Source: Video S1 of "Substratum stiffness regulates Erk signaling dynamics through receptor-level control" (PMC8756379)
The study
The authors culture MCF10A human mammary epithelial cells on fibronectin-coated polyacrylamide gels of different stiffness and ask whether, and at which step, the mechanical microenvironment affects signaling through the EGFR/Erk pathway.

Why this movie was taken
It is part of the basic description of Erk activity in single cells kept continuously in growth medium (which contains EGF), with no acute stimulus. Cells stably express an Erk kinase translocation reporter (KTR, iRFP-tagged; shown in grey). The KTR leaves the nucleus when Erk activity is high and is nuclear when it is low, so the cytoplasm-to-nucleus ratio is the readout, not overall brightness. Four panels, left to right: 0.1 kPa gel (like soft normal mammary gland), 0.9 kPa gel (intermediate), 4 kPa gel (like stiff mammary tumor), and fibronectin-coated glass (about 10^9 Pa). Spinning-disk confocal; 121 frames, printed clock 00:00 to 06:00, read as hours:minutes, so about 3 min per frame. Scale bar 100 µm. The file's own caption is only a number; identification rests on the panel labels.

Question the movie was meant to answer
How does Erk activity in individual cells behave over time on each substratum?

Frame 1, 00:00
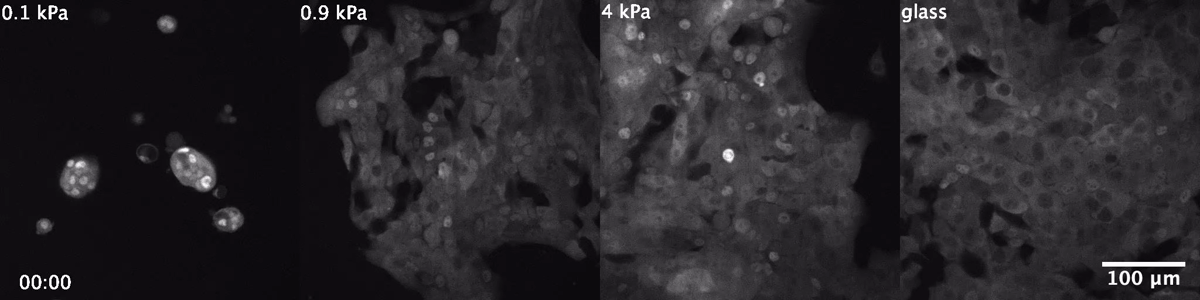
These are MCF10A mammary epithelial cells, bathed in EGF that keeps engaging EGFR and driving Ras, Raf, MEK and Erk. Active Erk phosphorylates the KTR, weakening its nuclear import and favouring export; when phosphatases win, the reporter returns to the nucleus. That exchange takes minutes, so 3-minute sampling should catch individual activity changes. In other MCF10A work, Erk fires in sporadic pulses shaped by negative feedback. The movie asks whether the substratum, through adhesion, spreading and cell contacts, alters that behaviour under the same growth medium.

The cells have already organised differently. On 0.1 kPa they hold together in compact, rounded clusters, probably because so soft a gel cannot balance the traction needed to spread. On 0.9 and 4 kPa they form spread sheets with gaps and free edges, and on glass a nearly continuous monolayer.

On glass, many nuclei exclude the KTR, as the close-up shows, so Erk is active in many cells, while a few neighbours with reporter-filled nuclei have low activity. The 0.9 and 4 kPa sheets mix both states, with more conspicuous reporter-filled nuclei. Several nuclei in the soft-gel clusters also look KTR-rich, suggesting low Erk, though crowding and thin cytoplasm make the ratio harder to judge. One frame cannot distinguish steady states from pulses.

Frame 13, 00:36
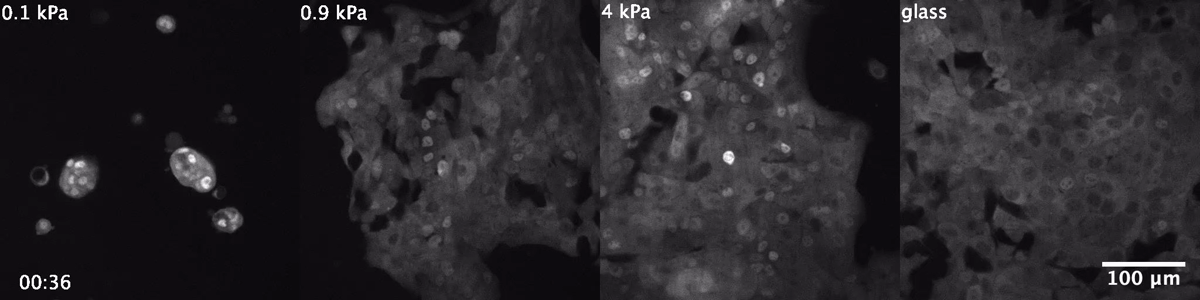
Over these 36 minutes most cells whose reporter can be followed keep the Erk state they began with. On glass most nuclei still exclude the KTR, the column of low-Erk nuclei on 0.9 kPa stays reporter-filled, and the clusters on 0.1 kPa keep their KTR-rich nuclei. The state is not locked, though: on 4 kPa one nucleus fills steadily, its ratio to the surrounding signal rising from about 1.7 to 2.7, so Erk probably falls there, and one faintly filled nucleus on glass rises from about 1.2 to 1.5.

Cells are also dividing. Beside a gap on glass, a KTR-excluding nucleus loses its outline by 00:09, the cell rounds up, and two daughters appear by 00:36. An already rounded cell at another glass gap splits by 00:27, and a large rounded cell on 4 kPa splits between 00:27 and 00:33. In such cells the nuclear envelope has broken down, so the even signal says nothing about Erk.

On 0.1 kPa, a rounded single cell with a dark interior travels far around the stationary clusters, up to about 100 µm in 6 minutes. That is too fast for ordinary epithelial crawling, so weak adhesion probably lets it drift.

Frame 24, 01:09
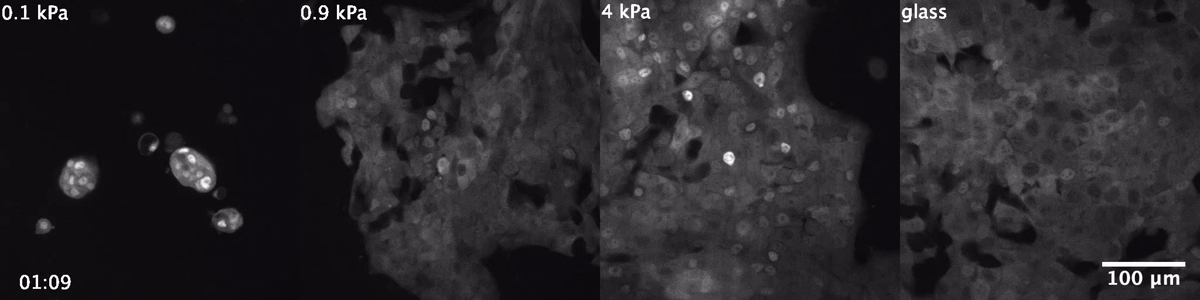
Erk activity starts to change in individual cells on all three sheets. On 4 kPa a KTR-filled nucleus loses part of its signal, its ratio to the surroundings dropping from about 2.1 at 00:36 to 1.6 at 00:54, while a nearby nucleus keeps filling and the brightest one does not change; Erk probably rose in the first and fell in the second. In the 0.9 kPa column the third and fourth nuclei dim by 01:03 although the bright one below them holds, which favours a brief Erk rise over a focus change. On glass, a nucleus that excluded the KTR only weakly at 00:36 excludes it clearly by 01:09.

Beside the upper gap on glass, a cell with a sharply KTR-excluding nucleus loses that outline at 01:03 and rounds up, probably entering mitosis. Two rounded cells on 0.9 kPa split, one at 00:42 and one at 01:09.

A hole opens in the 4 kPa sheet by 00:48 and small gaps open on glass, perhaps as contractile cells pull apart. The drifting cell on 0.1 kPa jumps roughly 130 µm between 00:48 and 00:51, then stays beside the oval cluster, consistent with passive drift followed by capture or settling.

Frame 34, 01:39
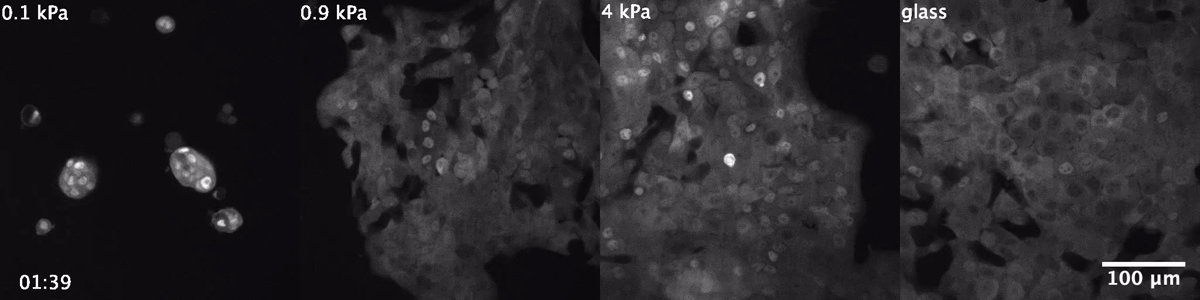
Cells whose Erk had probably risen return to low activity. On 0.9 kPa the dimmed third and fourth nuclei of the column refill by about 01:30 while the bright nucleus beside them stays constant, so Erk there probably pulsed for roughly half an hour to an hour. On 4 kPa the nucleus that had lost KTR refills, its ratio rising from about 2.0 to 2.4. The brightest 4 kPa nucleus does not change, and on glass many nuclei still exclude the reporter.

Division continues. The rounded cell at the upper gap on glass splits at 01:30–01:33, about 30 minutes after its nuclear outline vanished. On 0.9 kPa two touching cells round up by 01:18 and divide almost together, giving four small bodies by 01:39. They may be sisters still cycling in step, though the movie does not show their origin.

Small ragged openings on glass close by about 01:30 as a neighbouring cell spreads over them, so cells there reseal gaps as well as pull apart. On 0.1 kPa the drifting cell was not captured, as I had suggested: it leaves the oval cluster, passes the round one by 01:30 and moves roughly 60 µm in the next 3 minutes. That again favours passive drift of a poorly attached cell.

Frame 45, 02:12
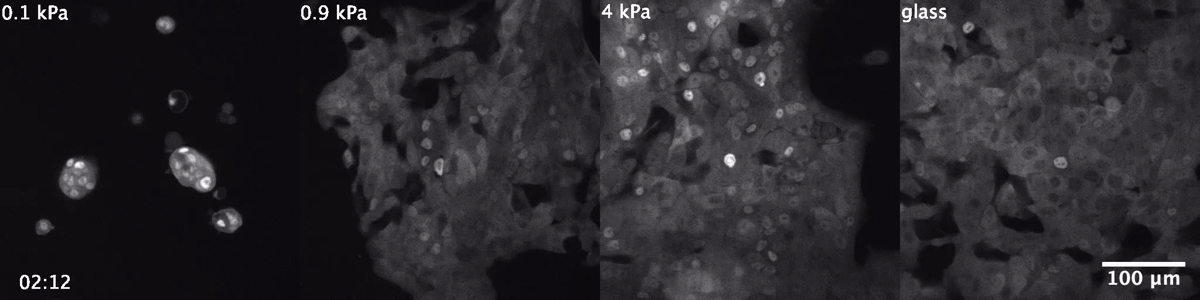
One cell on glass gives the clearest graded change so far. Its nucleus, already KTR-filled with dark nucleoli, fills further from about 01:42; its ratio to the surrounding signal climbs from 1.7 at 01:39 to a peak near 2.85 at 02:06, while the surroundings stay constant and neighbouring nuclei still exclude the reporter. Erk probably fell further there as phosphatases outpaced MEK. Neighbours sharing the same EGF medium did not follow, which points to control within individual cells.

Erk probably moves the other way elsewhere. The top nucleus of the 0.9 kPa column fades at about 02:03 while the one below stays bright, although it could have left the focal plane. On 4 kPa a strongly filled nucleus drops to a ratio of about 2.1 by 01:57 and refills to 2.9 by 02:12; the brightest nucleus is unchanged.

Another glass cell, with a sharply KTR-excluding nucleus, loses its nuclear outline by 01:45 and stays round to 02:12, probably in mitosis. On 4 kPa a gap opens from 01:51 and fine cracks appear near the edge, so cells are probably pulling on one another there too.

On 0.1 kPa the drifting cell moves roughly 100 µm between 01:54 and 02:00, then slows near the oval cluster. Its thin shell around a dark interior suggests a swollen, possibly dying cell.

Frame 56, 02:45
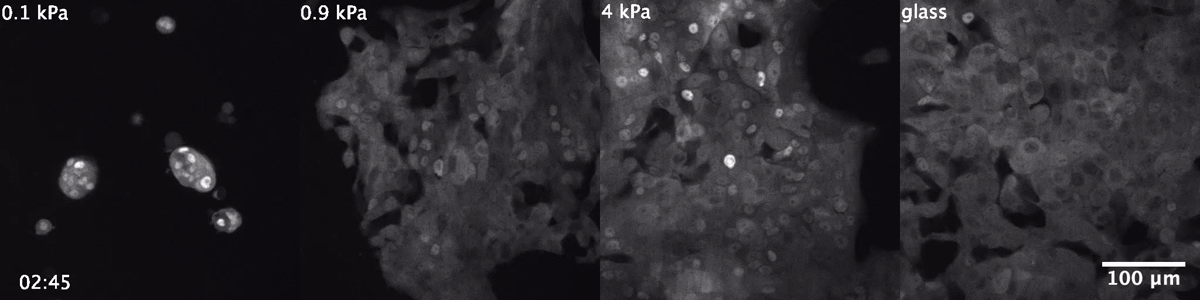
The clearest Erk change so far reverses. The glass cell whose nucleus had filled with KTR loses that signal steadily, its ratio falling from 2.5 at 02:12 to 1.2 at 02:45, when the nucleus almost matches its surroundings. Erk probably recovered over about half an hour. The same happens on gels: a 4 kPa nucleus falls from about 2.5 to 1.6 by 02:36, its second such episode, and the second and third nuclei of the 0.9 kPa column dim by about 02:30. The brightest 4 kPa nucleus stays constant, so steady and pulsing cells coexist and a field-wide focus shift does not explain the changes.

On glass, the cell rounded since 01:45 splits into two at 02:21. Elsewhere another KTR-excluding nucleus is shrunken and irregular at 02:24, loses its outline by 02:27 and rounds away from its neighbours. This is probably mitotic entry, after which the ratio is no longer informative.

The drifting cell leaves the 0.1 kPa field by 02:36. A ragged, patchy body drifts through the cell-free area on 4 kPa from 02:27 to 02:42; it is more like a cell fragment or dying cell than the hollow one.

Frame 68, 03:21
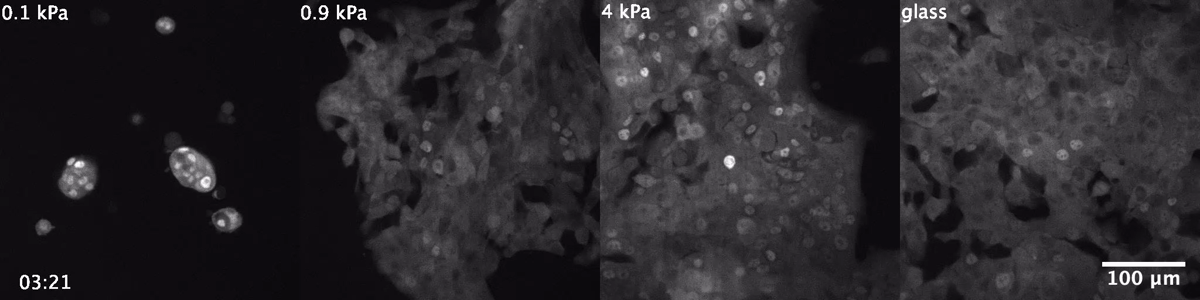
On glass, the cell that had just recovered loses Erk activity again, and neighbours join it. Its nucleus, with the same dark nucleoli, refills from 02:51 to a second peak at 03:15, about 70 minutes after the first, so the recovery at 02:45 was a brief Erk pulse in a mostly low-Erk cell. Three close neighbours fill between about 02:57 and 03:09; one of them loses its signal again by 03:18, so its dip lasted only about 20 minutes. A KTR-excluding cell right beside them does not change, which argues against focus alone. I earlier stressed control within individual cells; this clustering suggests neighbours can also share a cue, perhaps local ligand release, contact or tension, or recent common ancestry. On 4 kPa the nucleus that dimmed at 02:36 refills by 03:12, while the brightest one stays constant.

The rounded cell above flattens back into the sheet by about 03:03, probably after division, though I cannot resolve daughters. Beside a gap, two neighbouring KTR-excluding cells enter mitosis in turn: the first loses its nuclear outline at 03:06, the second at 03:18, and both round up as the gap beside them opens.

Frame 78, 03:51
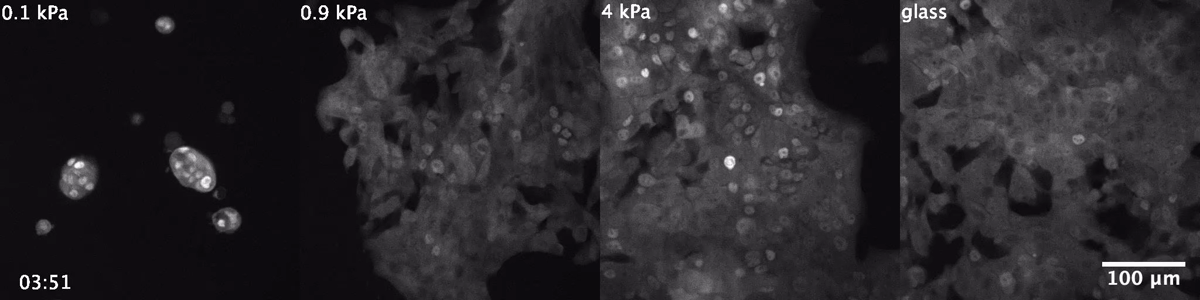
On glass, the low-Erk group formed around 03:00 is breaking up, because its members recover at different times. Of the three cells still KTR-rich at 03:21, the repeating cell falls from a ratio of about 1.9 to 1.2 by 03:51, its second probable Erk pulse, and another is only faintly filled by then. The third, right beside them, stays bright with sharp nucleoli, so a simple focus shift does not explain the fading. Any cue that pushed these neighbours down together therefore did not set how long they stayed down; each cell's own phosphatase and feedback balance probably does.

Erk also appears to pulse on the gels. The 4 kPa nucleus that refilled by 03:12 dims again by 03:36–03:48, its third episode, and the second nucleus of the 0.9 kPa column fades over the same period while the third stays bright until about 03:40. The brightest 4 kPa nucleus is constant.

Of the two mitotic cells beside the glass gap, the first splits at 03:33, about 27 minutes after losing its nuclear outline; the second stays a single rounded body through 03:51. A third neighbour loses its outline by 03:24 and rounds up, and the gaps widen around them.

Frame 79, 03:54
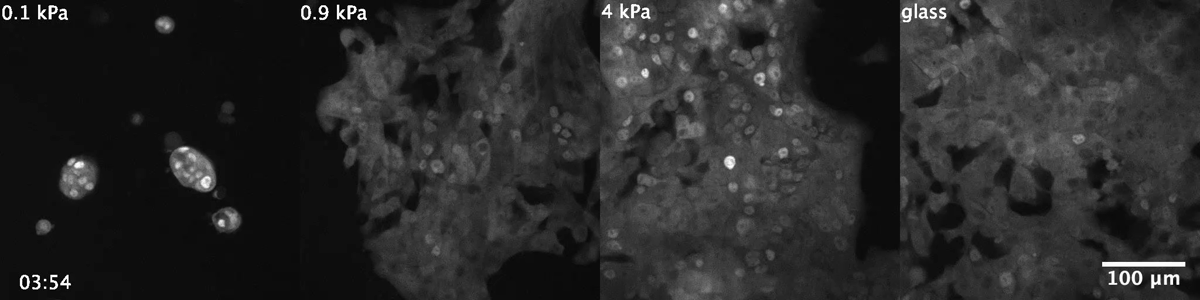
The second mitotic cell beside the glass gap splits its chromosomes and cytoplasm. It has been a single rounded body since its nuclear outline vanished at 03:18; at 03:54 two smaller bodies sit there, their centres roughly 10–15 µm apart. Thirty-six minutes from envelope breakdown to separation fits mitosis, and following the rounded cell through each frame makes two overlapping cells sliding apart unlikely. The daughters' even KTR signal says little about Erk until nuclear envelopes re-form and the reporter is sorted again.

The last strongly KTR-filled member of the low-Erk group stays bright with dark nucleoli, while neighbouring nuclei still exclude the reporter, so its low activity outlasts that of the others. The repeating cell beside it stays near its lowest nuclear ratio, about 1.2, so its Erk is probably still raised. The brightest 4 kPa nucleus and the soft-gel clusters show no clear change in these 3 minutes.

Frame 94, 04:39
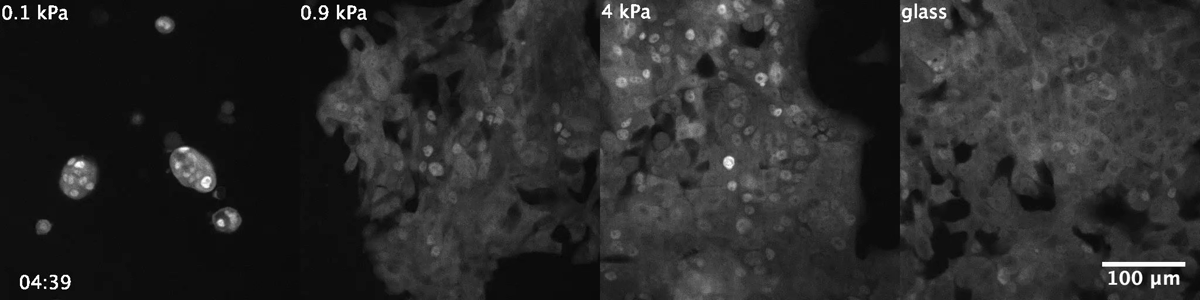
The last low-Erk cell of the earlier group on glass now recovers, and a second small cluster dips almost on the same spot. The persistent nucleus stays KTR-filled through 04:00, weakens by 04:15 and blends into its surroundings by 04:21, so that episode lasted over an hour, longer than its neighbours'. The faint nucleus beside it fills slightly from about 04:06 and stays so to 04:39. It is the same cell that filled at 02:06 and 03:15, so this is a third, weaker fall in Erk at a similar spacing. Two more nearby nuclei fill between about 04:18 and 04:30 and remain low in Erk at 04:39, while others around them still exclude KTR. The staggered recurrence strengthens the case for a local influence, and the repeats show that one cell can cycle.

On 0.9 kPa the top nucleus of the column reappears from 04:09 and the third fills strongly, so Erk probably falls there again. On 4 kPa a gap opens by about 04:24; the brightest nucleus there stays filled.

The rounded daughters flatten and the glass gap beside them closes only by about 04:36, presumably as they and their neighbours spread over it. One has a re-formed, weakly KTR-excluding nucleus by 04:39.

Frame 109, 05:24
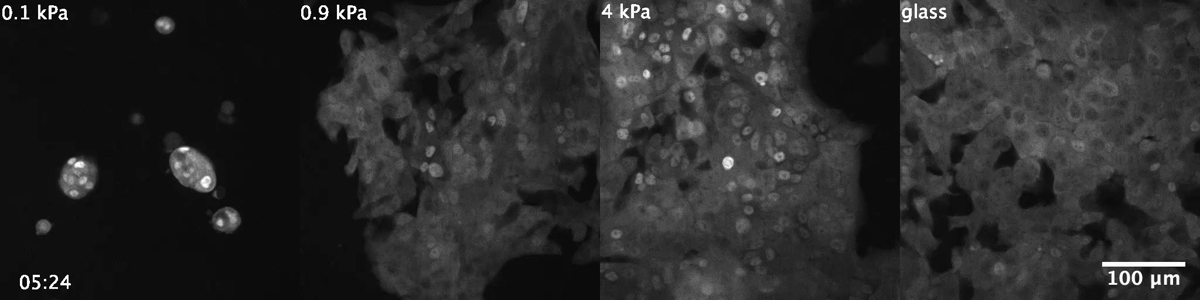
On glass, a KTR-excluding cell probably enters mitosis. Its nucleus becomes more sharply excluded from 04:39 to 04:54, turns small and irregular by 05:00 and loses its outline by 05:06, as the nuclear envelope breaks down. The cell then stays a single rounded body through 05:24, with no daughters yet. A second cell to its left may be following: its nucleus is small and sharply dark at 05:18, then indistinct at 05:24.

Several cells have now shown this sequence, but it need not mean high Erk. In zebrafish embryos the unmodified Erk KTR also responds to Cdk1, and Erk activity itself drops just before mitosis [PMC7615346], so exclusion before envelope breakdown could be Cdk1 acting on the reporter.

The repeating glass cell passes a shallow minimum near 04:57, ratio about 1.2, and fills again to 1.5 by 05:24, its fourth fall in Erk. On 0.9 kPa the column's nuclei are all KTR-rich again after their separate dips, and the 4 kPa nucleus that dimmed around 03:48 is slowly refilling. The brightest 4 kPa nucleus and the soft-gel clusters stay KTR-rich.

Gaps lower in the glass sheet change shape and some widen, probably as cells retract or pull on one another.

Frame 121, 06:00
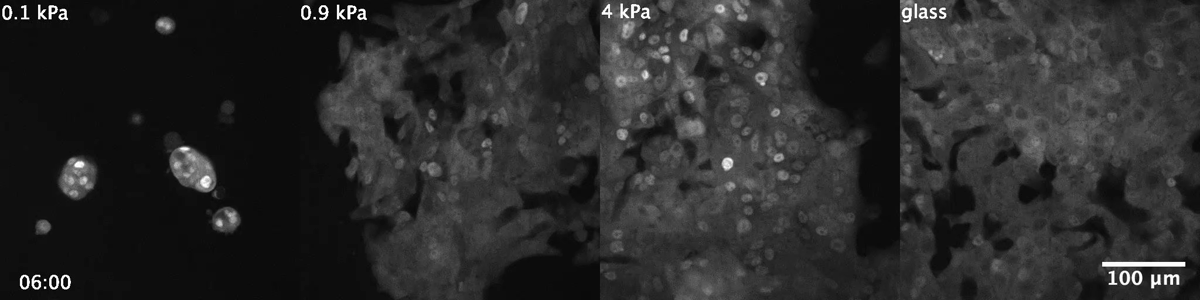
On glass, the rounded mitotic cell divides: it is a single body at 05:33, shows two lobes at 05:36 and is two daughters by 05:39, about half an hour after its nuclear outline disappeared. This confirms the mitotic entry I called probable.

Erk activity keeps turning over. The repeating glass cell reaches its fourth nuclear KTR peak near 05:30, about an hour after the third, and fades by 05:45, staying faint to 06:00. Its cycle of roughly 60–70 minutes has lasted since 02:06, with the last two peaks shallower. A small nucleus nearby fills from about 05:36 and stays bright, probably a new fall in Erk. On 0.9 kPa the third nucleus of the column, strongly filled until 05:36, loses most of its signal by 05:48 while those around it stay bright, so Erk probably rises in that cell alone. A slit in the glass sheet closes by 05:36.

The brightest 4 kPa nucleus stays filled to the end, and soft-gel nuclei remain KTR-rich. Over six hours, Erk activity thus ranges from steady states to repeated pulses, seen on 0.9 kPa, 4 kPa and glass but not clearly on 0.1 kPa; single fields with different crowding cannot isolate stiffness as the cause.

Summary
EGF in the medium drives Erk through EGFR, Ras, Raf and MEK. Active Erk shifts the KTR out of the nucleus, and phosphatases let it return. The cells organised differently by 00:00: compact clusters on 0.1 kPa, gapped sheets on 0.9 and 4 kPa, a nearly continuous monolayer on glass. Many glass nuclei excluded KTR throughout, so Erk stayed high there, whereas the brightest 4 kPa nucleus and several in the soft-gel clusters stayed KTR-rich to 06:00.

Other cells changed repeatedly. One glass nucleus filled with KTR and emptied in turn, with peaks at 02:06, 03:15, about 04:30 and 05:30; neighbours filled around 03:00 and 04:30. A 4 kPa nucleus dimmed around 00:54, 02:36 and 03:48 and refilled each time, and nuclei of the 0.9 kPa column dimmed and refilled at separate times. Cells divided on glass, 0.9 and 4 kPa, most clearly on glass at 00:36, 03:33, 03:54 and 05:36, and gaps opened and closed, enlarging on glass from about 3% to 8% of the field. On 0.1 kPa, clusters barely moved, while one poorly attached cell drifted around them before leaving by 02:36.

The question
The movie answers this partly. On glass, Erk looks mostly high, with dips lasting about 20 minutes to over an hour and one cell cycling every 60–70 minutes (compare 02:06, 02:45, 03:15 and 03:51). On 4 kPa, steady low-Erk nuclei, high-Erk cells and pulsing cells coexist. On 0.9 kPa states are also mixed, and the KTR-rich column is not steady: its nuclei lose signal one or two at a time, as at 01:03, 02:30 and 05:48. On 0.1 kPa, the clusters look largely low and steady, with no clear pulse, but crowding and thin cytoplasm make the ratio unreliable. Steady neighbours argue that the pulses are not just focus drift. One field per substratum, differing in crowding and focus, cannot establish a stiffness effect; segmented single-cell ratios are needed.

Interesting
First, individual cells can cycle. The glass nucleus peaked four times, its nucleus-to-surround ratio falling from 2.85 at 02:06 to 1.2 at 02:45 and rising to 2.1 at 03:15. Delayed negative feedback could set such a rhythm. The first two cycles are secure and the later, shallower ones less so; few cells were followed this closely. A nuclear marker and longer tracks would show how common the period is, and brief MEK inhibition whether its phase can be reset.

Second, dips on glass clustered in space and were staggered in time, around 03:00 and again around 04:30. Neighbours may share a cue, such as ligand supply, tension or ancestry; in starved MCF10A sheets, dying cells send Erk waves to their neighbours [PMC11308913]. I am moderately confident of the clustering but not the cause. Tracked ratios compared with shuffled positions would test it, followed by blocking ligand shedding or contractility.

Third, glass cells sharply excluded KTR just before losing their nuclear outline, as at 04:54–05:06. Erk may rise before mitosis, or Cdk1 may phosphorylate the reporter, as it does in zebrafish embryos [PMC7615346]. The sequence is fairly secure; its meaning is not. Brief MEK or Cdk1 inhibition, or the modified KTR that ignores Cdk1, would separate these.

Fourth, strongly KTR-filled nuclei on 4 kPa roughly double, from about 30 at 00:00 to about 55 at 06:00. Erk may decline there as cells crowd or local EGF is depleted, but the image also sharpens, so focus could contribute and confidence is moderate. Z-stacks with a nuclear marker, at controlled density and with EGF replenished, would test it.

